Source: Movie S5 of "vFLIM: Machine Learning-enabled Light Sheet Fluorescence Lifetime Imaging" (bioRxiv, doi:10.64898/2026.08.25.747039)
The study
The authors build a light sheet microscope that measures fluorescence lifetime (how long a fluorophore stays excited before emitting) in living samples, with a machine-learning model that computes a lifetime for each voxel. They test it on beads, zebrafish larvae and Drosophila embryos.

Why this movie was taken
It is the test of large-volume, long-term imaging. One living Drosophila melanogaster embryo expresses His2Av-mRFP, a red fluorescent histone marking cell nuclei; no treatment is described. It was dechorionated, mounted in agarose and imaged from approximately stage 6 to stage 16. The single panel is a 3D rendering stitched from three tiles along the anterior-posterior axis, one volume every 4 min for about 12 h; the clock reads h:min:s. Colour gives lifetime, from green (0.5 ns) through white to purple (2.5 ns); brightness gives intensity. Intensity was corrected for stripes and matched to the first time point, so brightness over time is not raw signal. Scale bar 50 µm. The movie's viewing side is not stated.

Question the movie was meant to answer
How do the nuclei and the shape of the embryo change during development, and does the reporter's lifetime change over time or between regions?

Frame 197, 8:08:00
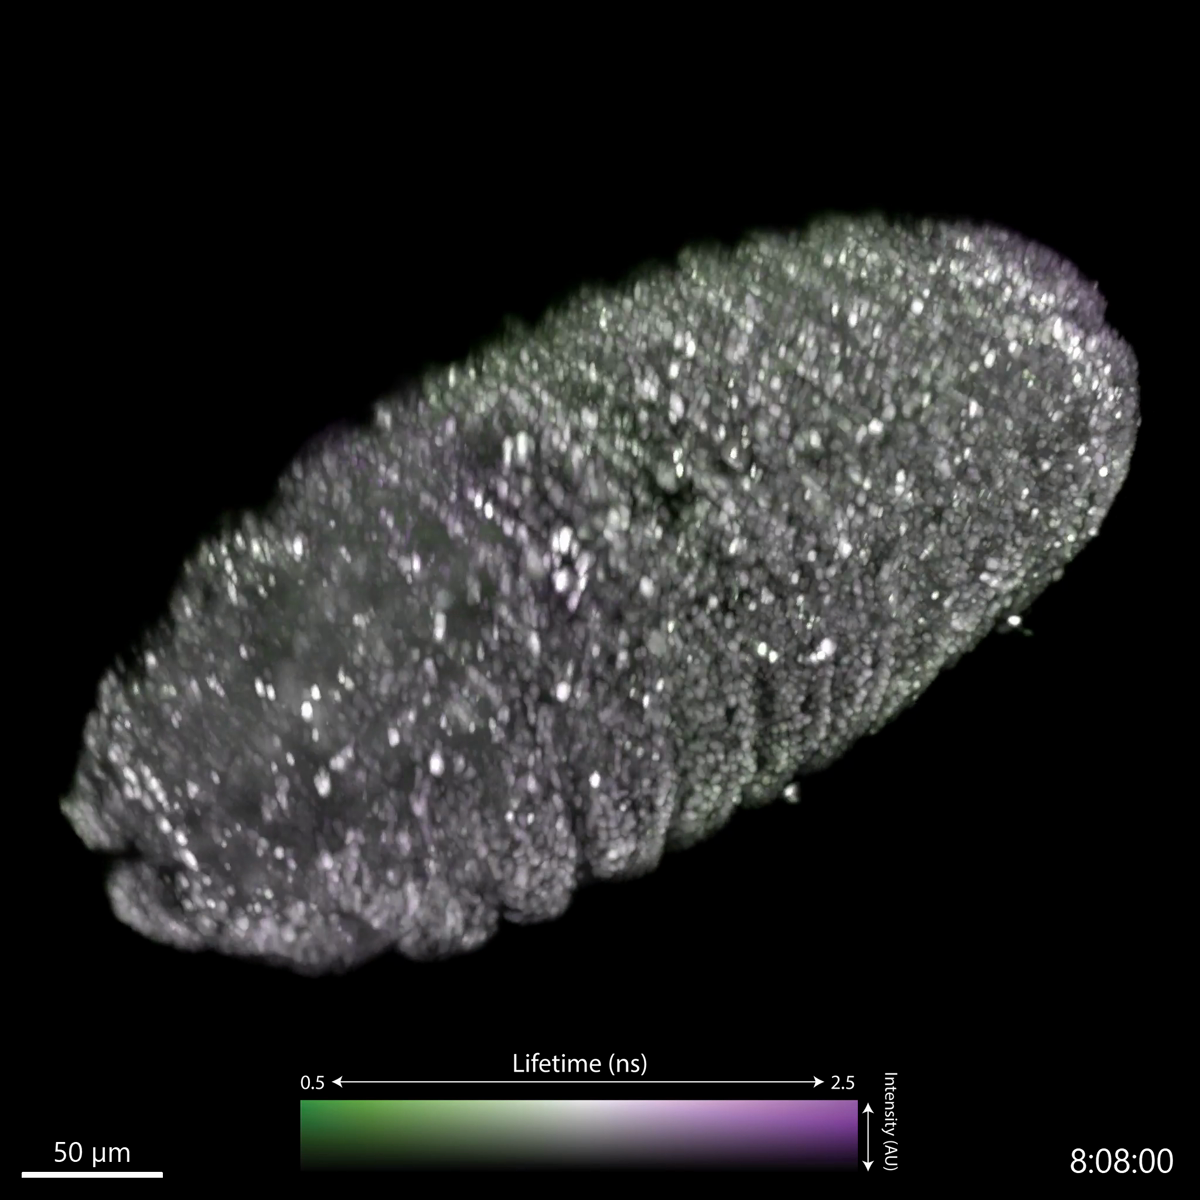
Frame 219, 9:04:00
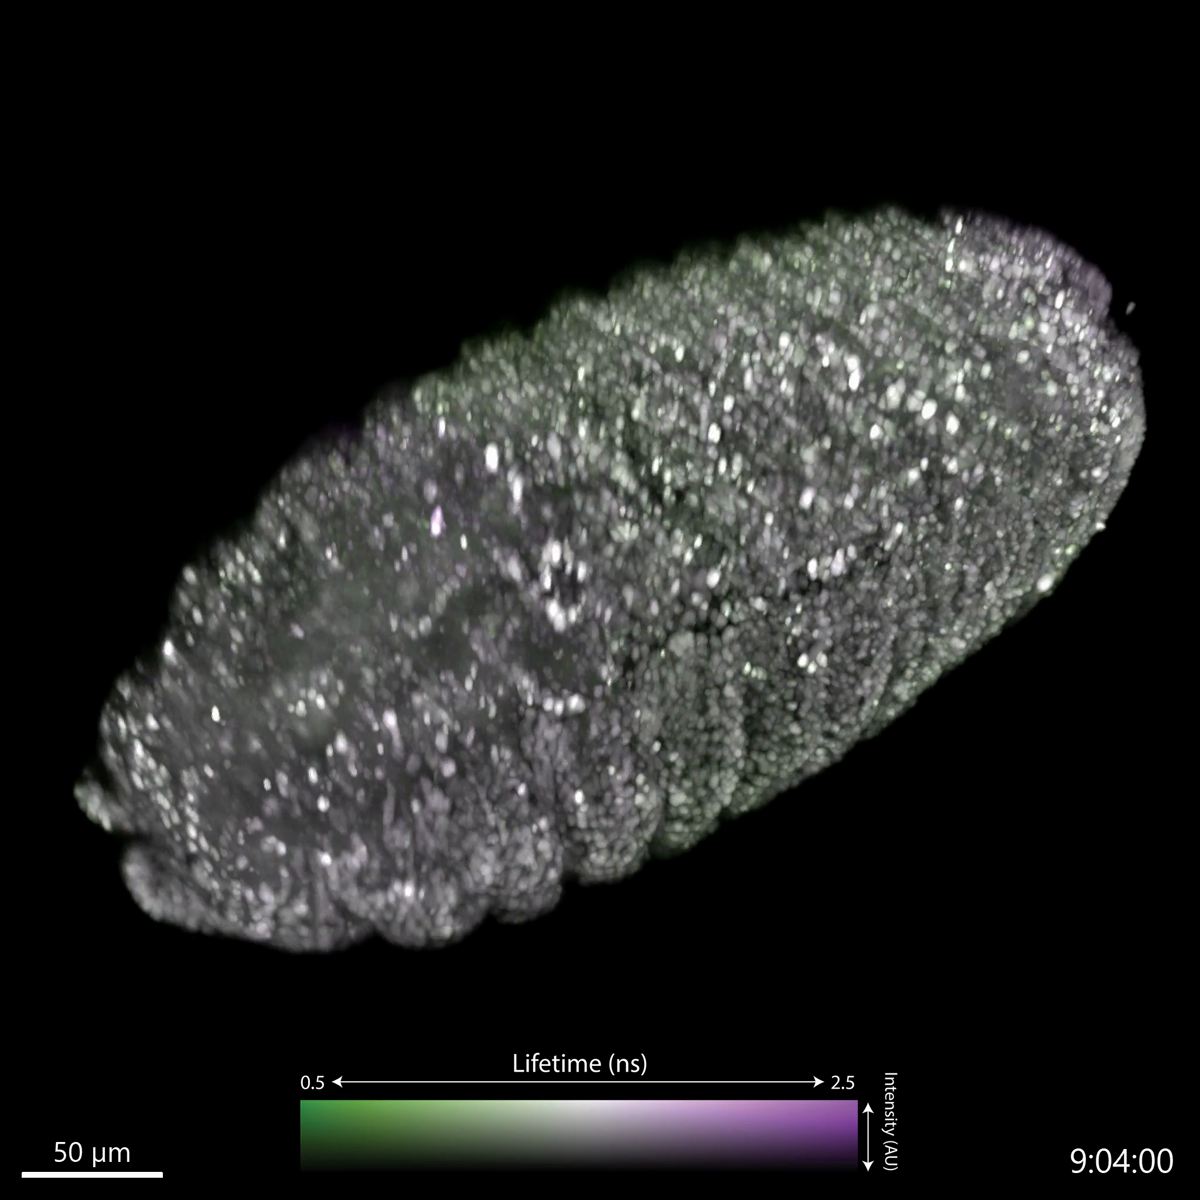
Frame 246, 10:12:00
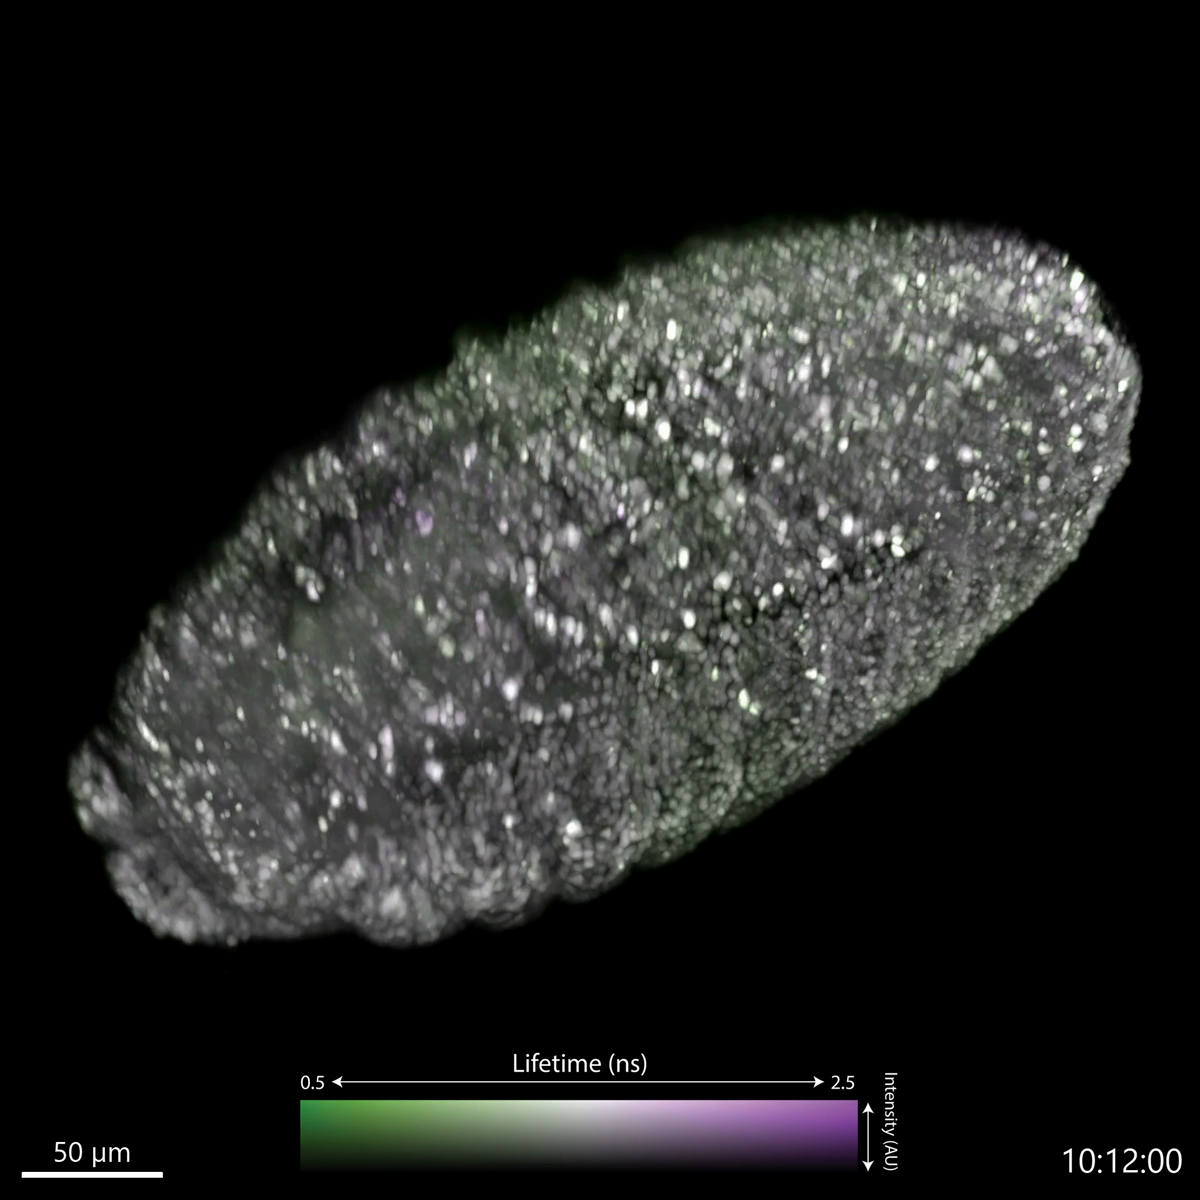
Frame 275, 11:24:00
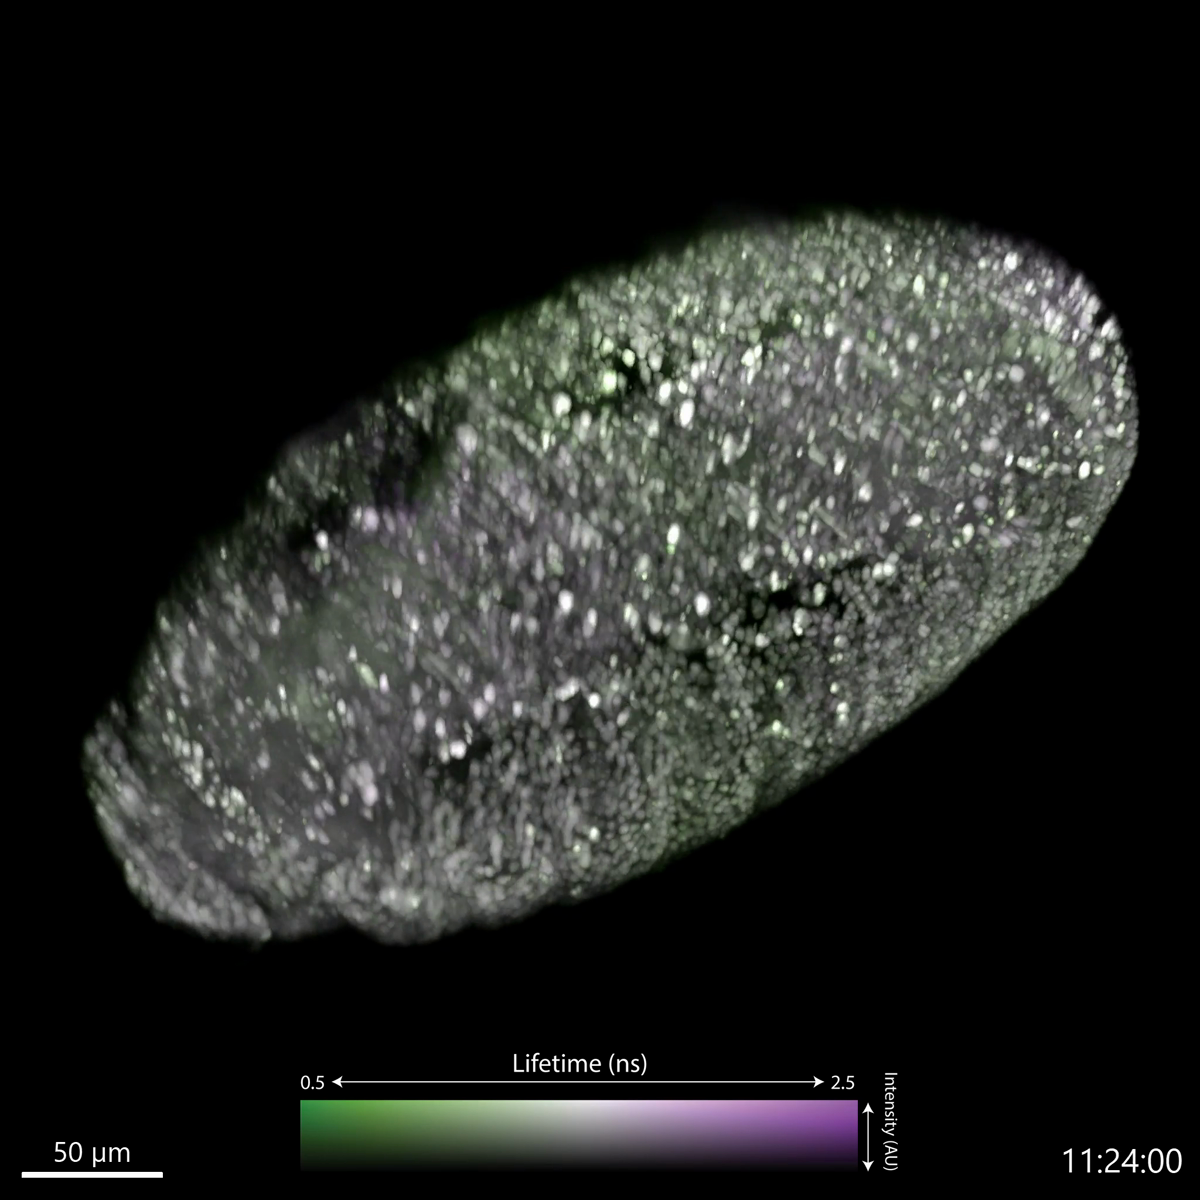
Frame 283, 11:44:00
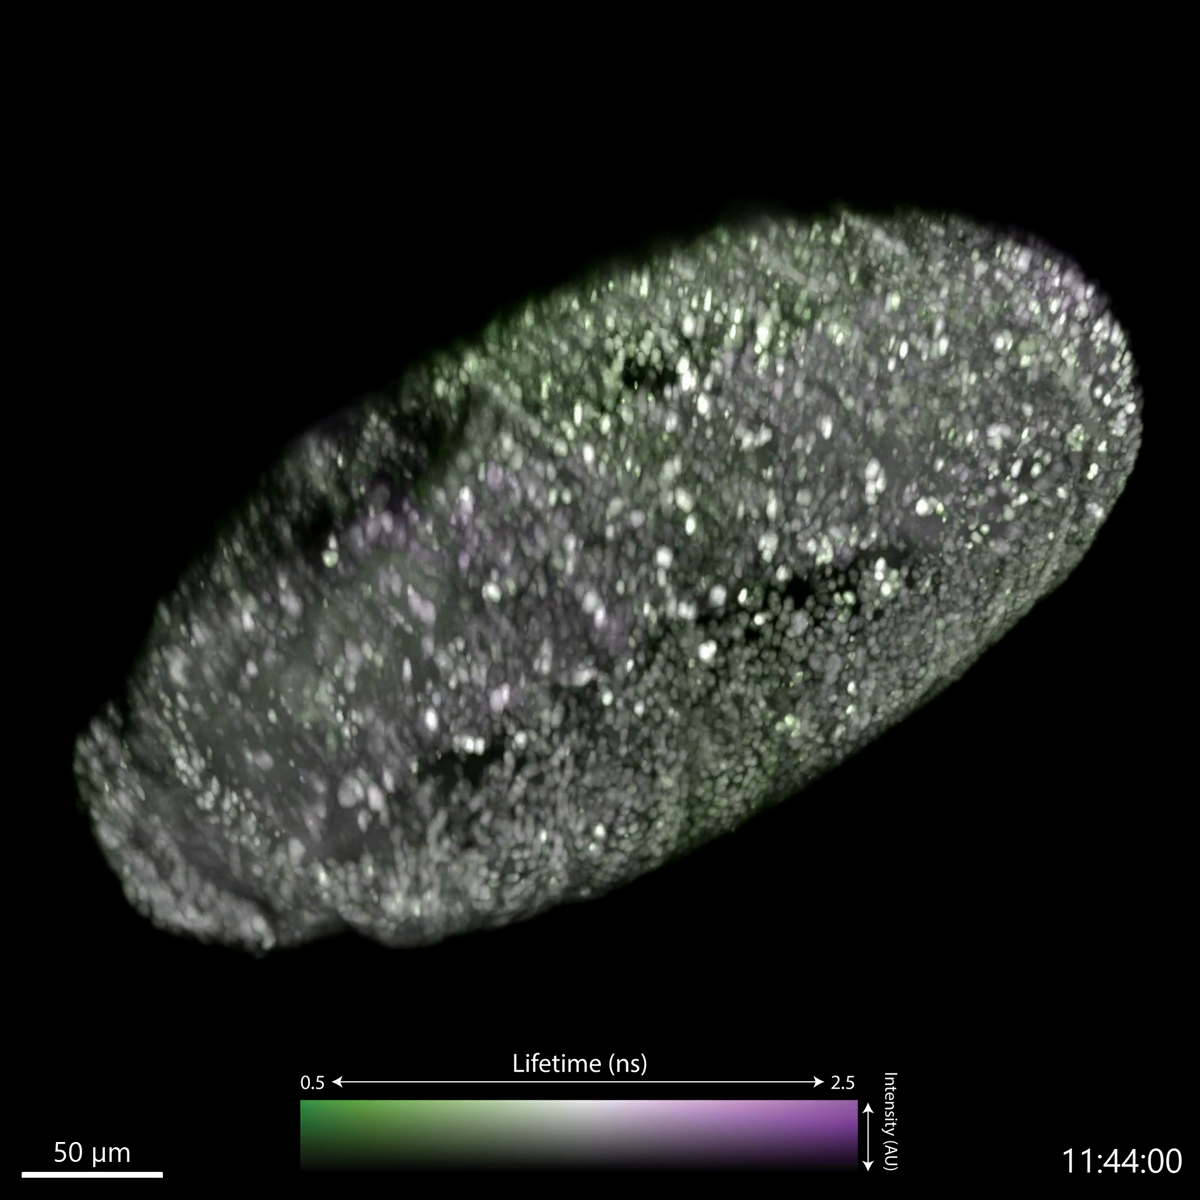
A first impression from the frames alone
Flank gaps widen instead of closing at the time dorsal closure should advance. Frames: the lower epidermis has a sharp upper margin by 9:04. The dark strip above it widens from about 10:12 to 11:44 with large bright nuclei in it, while a gap opens on the opposite flank and a recess grows beside the thin domain. The margin does not clearly climb. Established: by stages 14 to 16 the epidermal edges should converge over a shrinking amnioserosa. Inference: the epidermis and amnioserosa may be separating or failing to close (light dose, agarose constraint, labelled line), or the amnioserosa may be thinning. Deep tissue separating under intact epidermis is an alternative. This bears on whether the embryo really reaches stage 16 normally.

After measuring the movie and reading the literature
Fly embryo side gaps are ventral, not dorsal
Dark gaps really open late along the flanks of this one fly embryo, but the movie shows its belly side; on the clearer flank the skin slides toward the unseen back, as normal dorsal closure would require, so the gaps are not evidence that closure fails.

What this movie cannot test comes first. There is one embryo, a nuclear marker only, no sections, no dorsal view and no unimaged sibling. My attempt to follow the early midline to the late gaps failed to support their symmetry: six of six seeds ended at y=319-335 rather than the gaps' midpoint of 260, with poor correlation.

The gaps themselves are real. Dark area in the lower trunk strip rises from 17 µm² at 10 h to 285 µm² at 11.6 h, the upper trunk gap from 0 to 75, the lower anterior gap from 1 to 178, and the upper anterior recess from 71 to about 1360, while three control regions stay at 0-15 µm².

The interpretation fails on orientation. The first reader took the lower margin for a dorsal-closure leading edge that ought to climb. The source captions label 5a and 5d as ventral views, and 5a at 11:52 shows dark strips either side of a central domain. In the movie a groove flanked by large bright nuclei lies on the visible face from 1 to 4 h. The dorsal leading edges are therefore out of view.

In a ventral view, closure should carry the flanks away from the centre. On the lower flank it does: at 10-11 h the epidermis moves outward at 5.6±2.2 µm/h while the centre is still (-0.5±1.5), in 11 of 11 columns. The difference is a step located at the strip, 6.0±2.8 µm/h in 6 of 6 trunk columns, not a uniform gradient. A synthetic shift was recovered exactly.

Several results limit this. At 8-9 h the lower flank did not outrun the centre (5 of 11). The upper gap has no reliable step (3 of 6 at 10-11 h), and the embryo's projected width grew about 6 µm, mostly at the upper edge, so swelling may explain much of the upper motion. Gap area grows fastest after the divergence peak. Intensities were histogram-matched to the first time point, so the depth of the darkness, especially in the blurred upper recess, may be exaggerated.

The nearest published result I opened, PMC9148979, describes the lateral epidermis moving dorsally during closure; PMC13260368 shows deeper trachea shifting with it. The direction seen here is ordinary. That the central domain is nerve cord, the gap is fluid space, and closure traction opens it are inferences, and local epidermal thinning or damage is not excluded. Figure S7 and the supplement add nothing on the gaps. As evidence that closure fails, the finding should be dropped; what remains is an unexplained detail pictured in Figure 5a.

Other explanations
1. Failed dorsal closure or epidermis-amnioserosa separation. Against: ventral view; the leading edges are not seen; lower sheet moves in the direction closure needs. The movie cannot show whether closure finishes. About 0.03 as cause of these gaps.
2. Amnioserosa thinning in the strips. Against: ventral position. Flat nuclei beyond the lower edge at 3:32-5:40 look like amnioserosa elsewhere (inference). About 0.02.
3. Display and processing. For: each time point was histogram-matched to the first, which could darken weak regions; the far upper flank is blurred and greener. Against for the lower strip: gradual local opening, bright neighbours, coincident flow step. About 0.1 for the lower strip; 0.4 contribution to the upper recess.
4. Whole-embryo roll. Against from 10 h: centre still, flanks opposite. At 8-9 h lower and centre share +2.7 and +2.4, so roll or drift is likely then.
5. Swelling or flattening. For: projected trunk width rises 184.0 to 190.3 µm from 9 to 11.6 h, mainly at the upper edge (lower edge shifts only about 4 px). This may explain much of the upper-flank motion. Against for the lower strip: motion is a step at the strip, not a uniform gradient.
6. Ventrolateral epidermal thinning or damage from light or mounting. The holes look empty between nuclei; no control. About 0.1.

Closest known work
Nearest: PMC9148979 (passages opened): lateral epidermis moves and elongates dorsally as the amnioserosa contracts. Same: direction of flank movement. Differs: E-cadherin, leading-edge view, no ventrolateral gap. Left as new: only the unexplained nucleus-poor spaces in one embryo.
PMC13260368 (passages opened): epidermis and tracheal trunks shift dorsally together. Gaps beside the cord not in what I read.
PMC7428013 (passages opened): macrophages run along both sides of the nerve cord and between cord and epidermis. No nuclear gap measured.
PMC9905486 (passages opened): cord condensation along the AP axis; no gap.
Evans et al. 2010 (epidermis-cord separation) is from memory only; searches did not return it.

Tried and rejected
- Dorsal view: rejected by midline groove and captions.
- Tying the strips' midpoint (y=260) to the drifting early midline: dropped as evidence, since tracking gave 319-335 in 6/6 seeds.
- Claiming divergence at both gaps: narrowed to the lower strip.
- Single-seed tracking: replaced by forward-backward PIV, as centre/posterior correlations were often only 0.4-0.6.
- Posterior PIV columns: velocities up to 48 µm/h are mismatches, excluded.
- Frozen frames: only regular export duplicates.
- Global dimming: control boxes stay bright.

